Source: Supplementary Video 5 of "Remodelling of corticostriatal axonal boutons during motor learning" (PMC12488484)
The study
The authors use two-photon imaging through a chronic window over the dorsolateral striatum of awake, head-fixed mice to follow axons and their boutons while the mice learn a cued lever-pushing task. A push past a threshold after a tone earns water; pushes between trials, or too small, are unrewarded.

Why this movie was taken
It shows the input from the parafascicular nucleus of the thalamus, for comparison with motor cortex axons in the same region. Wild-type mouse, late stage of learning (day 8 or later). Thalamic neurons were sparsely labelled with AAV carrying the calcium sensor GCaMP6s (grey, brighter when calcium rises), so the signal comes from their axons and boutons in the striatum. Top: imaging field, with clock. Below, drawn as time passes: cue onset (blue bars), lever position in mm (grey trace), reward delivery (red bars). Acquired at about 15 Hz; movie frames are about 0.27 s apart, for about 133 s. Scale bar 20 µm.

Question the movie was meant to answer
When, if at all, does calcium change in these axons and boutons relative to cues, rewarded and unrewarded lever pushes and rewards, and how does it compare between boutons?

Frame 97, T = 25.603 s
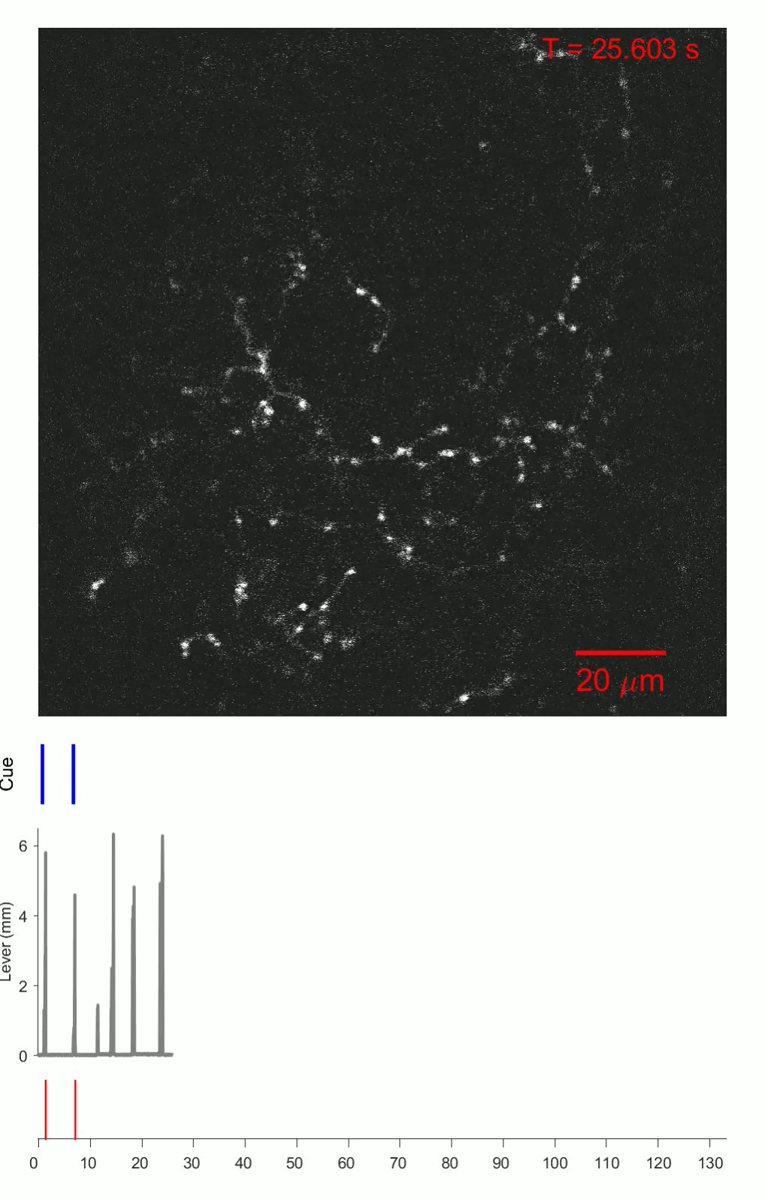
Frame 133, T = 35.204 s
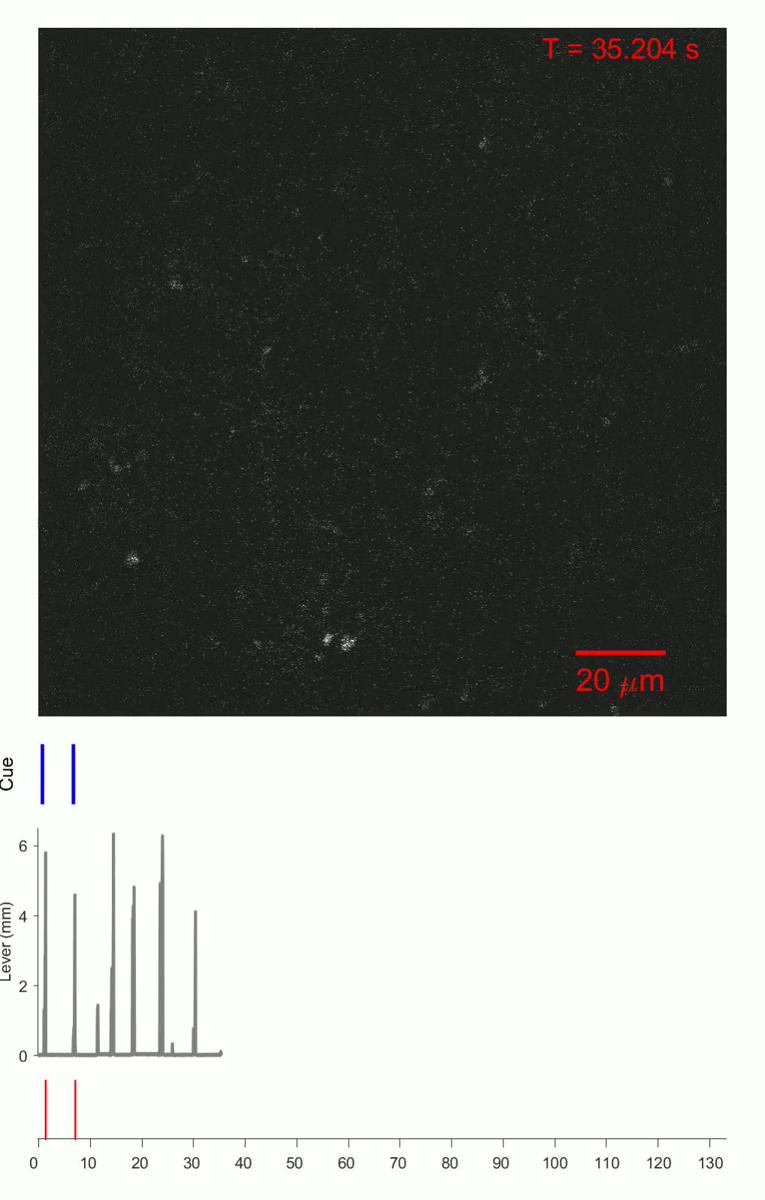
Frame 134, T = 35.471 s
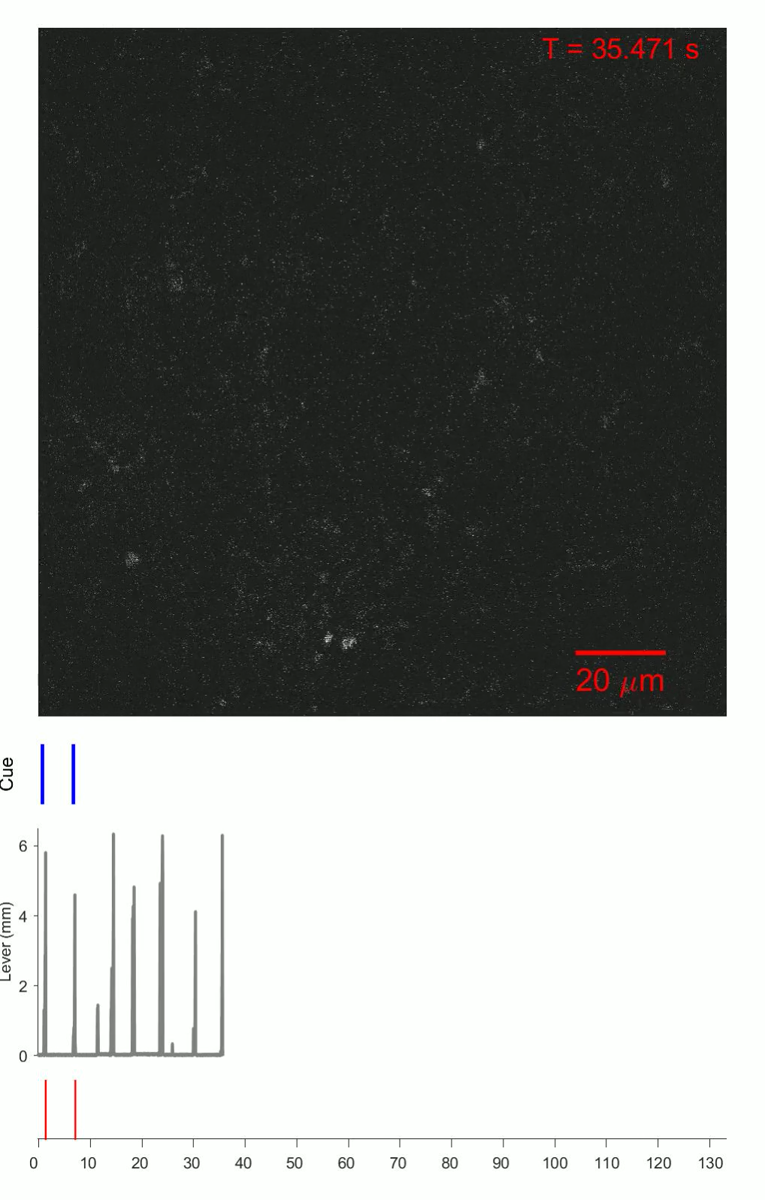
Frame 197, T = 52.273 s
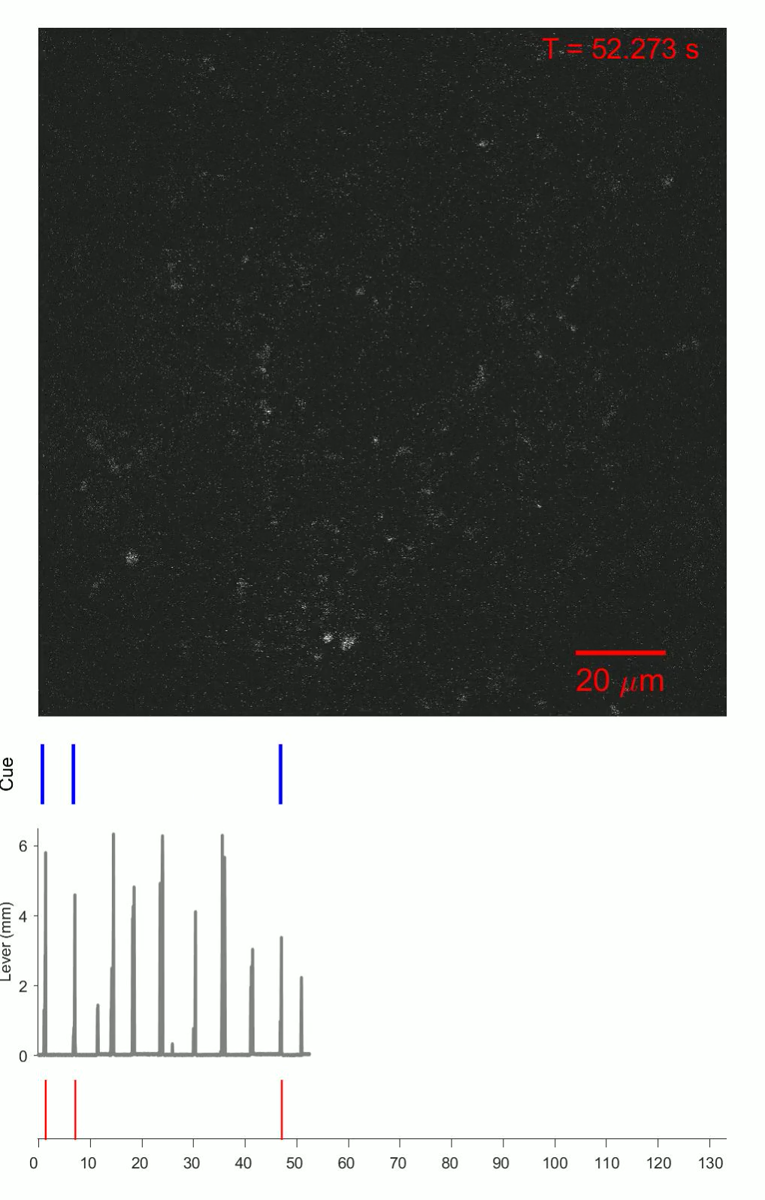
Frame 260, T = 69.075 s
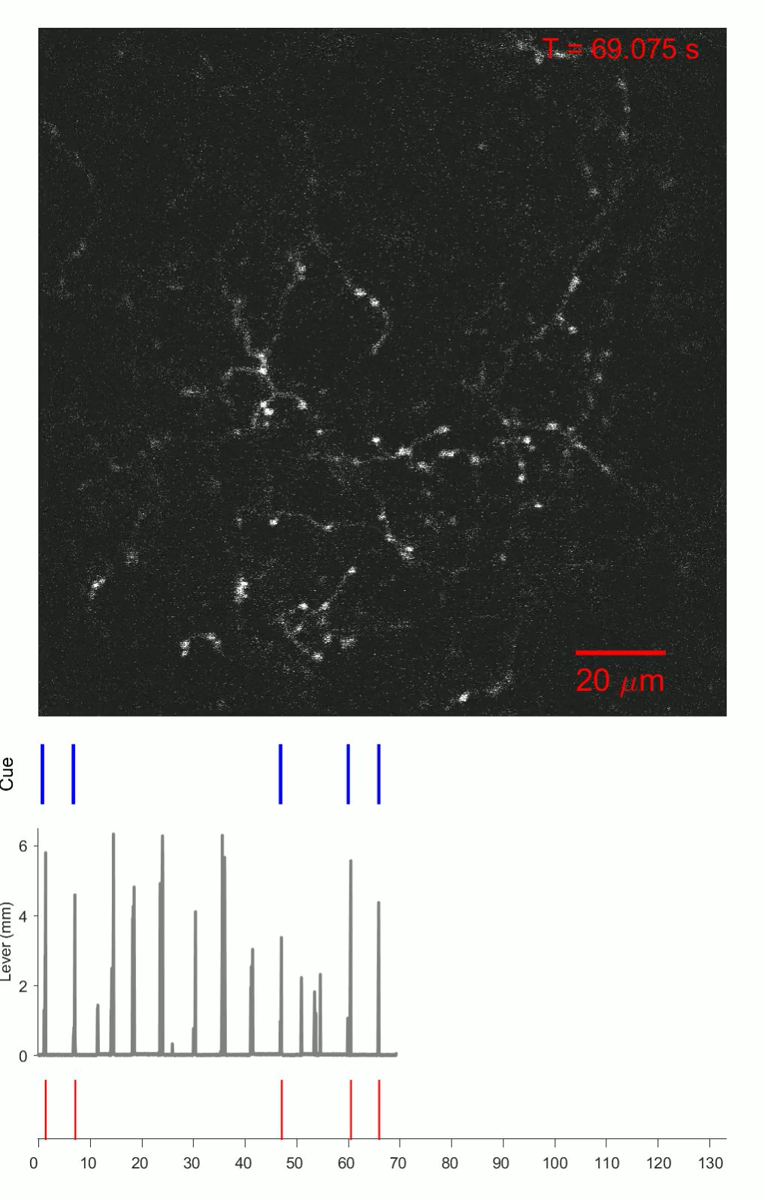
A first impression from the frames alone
Three delayed arbor-wide events arise without cue or water, one to two seconds after unrewarded pushes. Seen: with no cue or reward marked, calcium rises together across the arbor near 25 s (about full rewarded strength), 78 s (about two thirds) and 126.7 s (less than a third). Each follows an uncued push by roughly 1 to 2 s, longer than sensor delay. Each is preceded by a faint or modest shared rise nearer the push. Other full-sized pushes, including the densely sampled one at 113 s, have no such sequel. Inference: these may mark the mouse checking the spout, evaluating a missing outcome, or another unrecorded movement. Spontaneous bursts that happen to follow pushes are also possible because pushing is frequent.

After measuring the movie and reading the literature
Thalamic axons sometimes fire after unrewarded lever pushes
In one mouse, thalamic axons in the striatum that light up with rewarded lever pushes also lit up together about one and a half to two seconds after 3 of 18 unrewarded pushes, for a reason the movie cannot show.

Parafascicular axons in this field behave almost as one unit: 93 sampled spots share a median correlation of 0.91. They light strongly after each of nine rewarded pushes. I asked whether three uncued events are real, and what they follow.

They are real. Large late rises follow 3 of 18 uncued push episodes, with steps of 63, 53 and 28 times frame noise; a fourth is marginal at 5.4. The 25 s event reaches about 40 grey levels, the lower end of rewarded peaks; the 78 s one about 29, of which about 20 is new; the last about 12. At least 95% of spots take part each time, against 8% after the 113 s push, with no image shift. Lags are 1.6, 2.1 and 1.6 s from push start but 1.0, 1.4 and 0.8 s from push end, so the third is only weakly delayed.

A small near-push rise precedes all three, as the first reader said. It is not distinctive: 8 of 18 pushes have one above 5 SD, and 6 of these have no large sequel.

The link to pushes is not established. Random eligible moments would match the three lags with P = 0.08 by largest lag or 0.21 by mean. In favour, 5 of 5 large uncued onsets fall within 2.2 s of a push, and about 31 s far from pushes contain no separate large onset; but this set mixes in ordinary near-push rises and its mean-lag test depends on window and threshold. I withdraw an earlier, hand-picked P = 0.003.

The cause is untested. Licks were recorded by the authors but are not drawn. A response like the rewarded one, triggered by an unseen act or state, is my preferred reading: rewarded trials also carry later input in the same time range, and a small lever twitch occurs just after the peak of one event. In the behaviour movie the jaw region moves at every uncued push and once about 1.7 s later, but no tongue was resolved and movement at every push cannot explain events after 3 of 18. Missing-outcome evaluation is weaker still, since 15 of 18 unrewarded pushes lack the event.

The paper says activity was 'almost exclusively' in rewarded trials, and Fig. 3j shows a faint average unrewarded rise; Fig. 4 adds only structure. The nearest paper, a rat preprint, finds parafascicular peaks around unrewarded port entries, while a sister pathway shows none. What is left is a modest observation in one mouse.

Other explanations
1. Spontaneous or state-driven bursts that happen to follow frequent pushes (about 35%). For: P = 0.08 and 0.21 for the three events. Against: with automatic detection, 5 of 5 uncued onsets above 8 units fell within 2.2 s of a push, where 48% of eligible time lies (0.48^5 is about 0.03), and about 31 s of eligible time far from pushes held no separate large onset; the one large step there (26.4 s) continues the 25 s event. But that set includes near-push rises, and its mean-lag P was 0.07-0.14 across exclusion windows, so it does not establish the delayed events. A less strict window even gave P = 0.89 because late post-reward rises entered.
2. A signal of a missing outcome (about 10%). Against: 15 of 18 equally unrewarded pushes lack the large event. No omission trials exist for these axons.
3. Multi-step or prolonged pushes (about 7%). For: 2 of 3 event pushes were drawn in steps and the 126.7 s event lags the push end by only 0.8 s. Against: the long pushes at 35.5 and 116.6 s gave no large rise.
4. Imaging artefact (under 3%). Against: flat background, shifts of 0.2 px or less, no duplicated frames.

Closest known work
Nearest: PMC13308099 (opened; 2026 preprint, rat PF photometry): late in training the PF peak did not differ between cue, consumption and unrewarded inter-trial port entries. Same: PF activity around unrewarded visits to the reward site. Differs: rat, bulk photometry, Pavlovian, no lever push, and PF paused during consumption, opposite to the sustained post-reward activity here.
PMC10079292 (opened; mouse rostral intralaminar to dorsal striatum): signals at action initiation and reward acquisition, but none on unreinforced entries and lower on premature ones. Different nucleus; counts against a spout-check account.
PMC11097993 (opened; rat Pf units): separate excitations to cue, press and reward; I found no test of unrewarded presses.
PMC8558393 (opened, review): no such event in passages read.
PMC11195117 (opened; source preprint): passages read report only M1 activity.
PMC12488484 (source; opened).
Left as new: individual arbor-wide events late after a few unrewarded pushes, at axon resolution, in one mouse.

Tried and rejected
Rejected: motion, focus or background change; missed-trial noise; push size as the cause, since 6.3 mm pushes at 35, 109, 113 and 117 s gave no large rise while a 4 mm push preceded the 78 s event.
Tests that went against the reading: three-event timing P = 0.08 and 0.21 with drawn push times, weaker than my first estimate from approximate times, 0.045 and 0.13. My six-event P = 0.003 used hand-picked onsets; automatic detection gives mean-lag P from 0.002 to 0.89 depending on threshold and window, so I withdraw it as support. Near-push rises do not predict late events (6 of 8 without a large one). The jaw and tongue-region mean motion 0.8-3 s after uncued pushes was near baseline in Video 1.

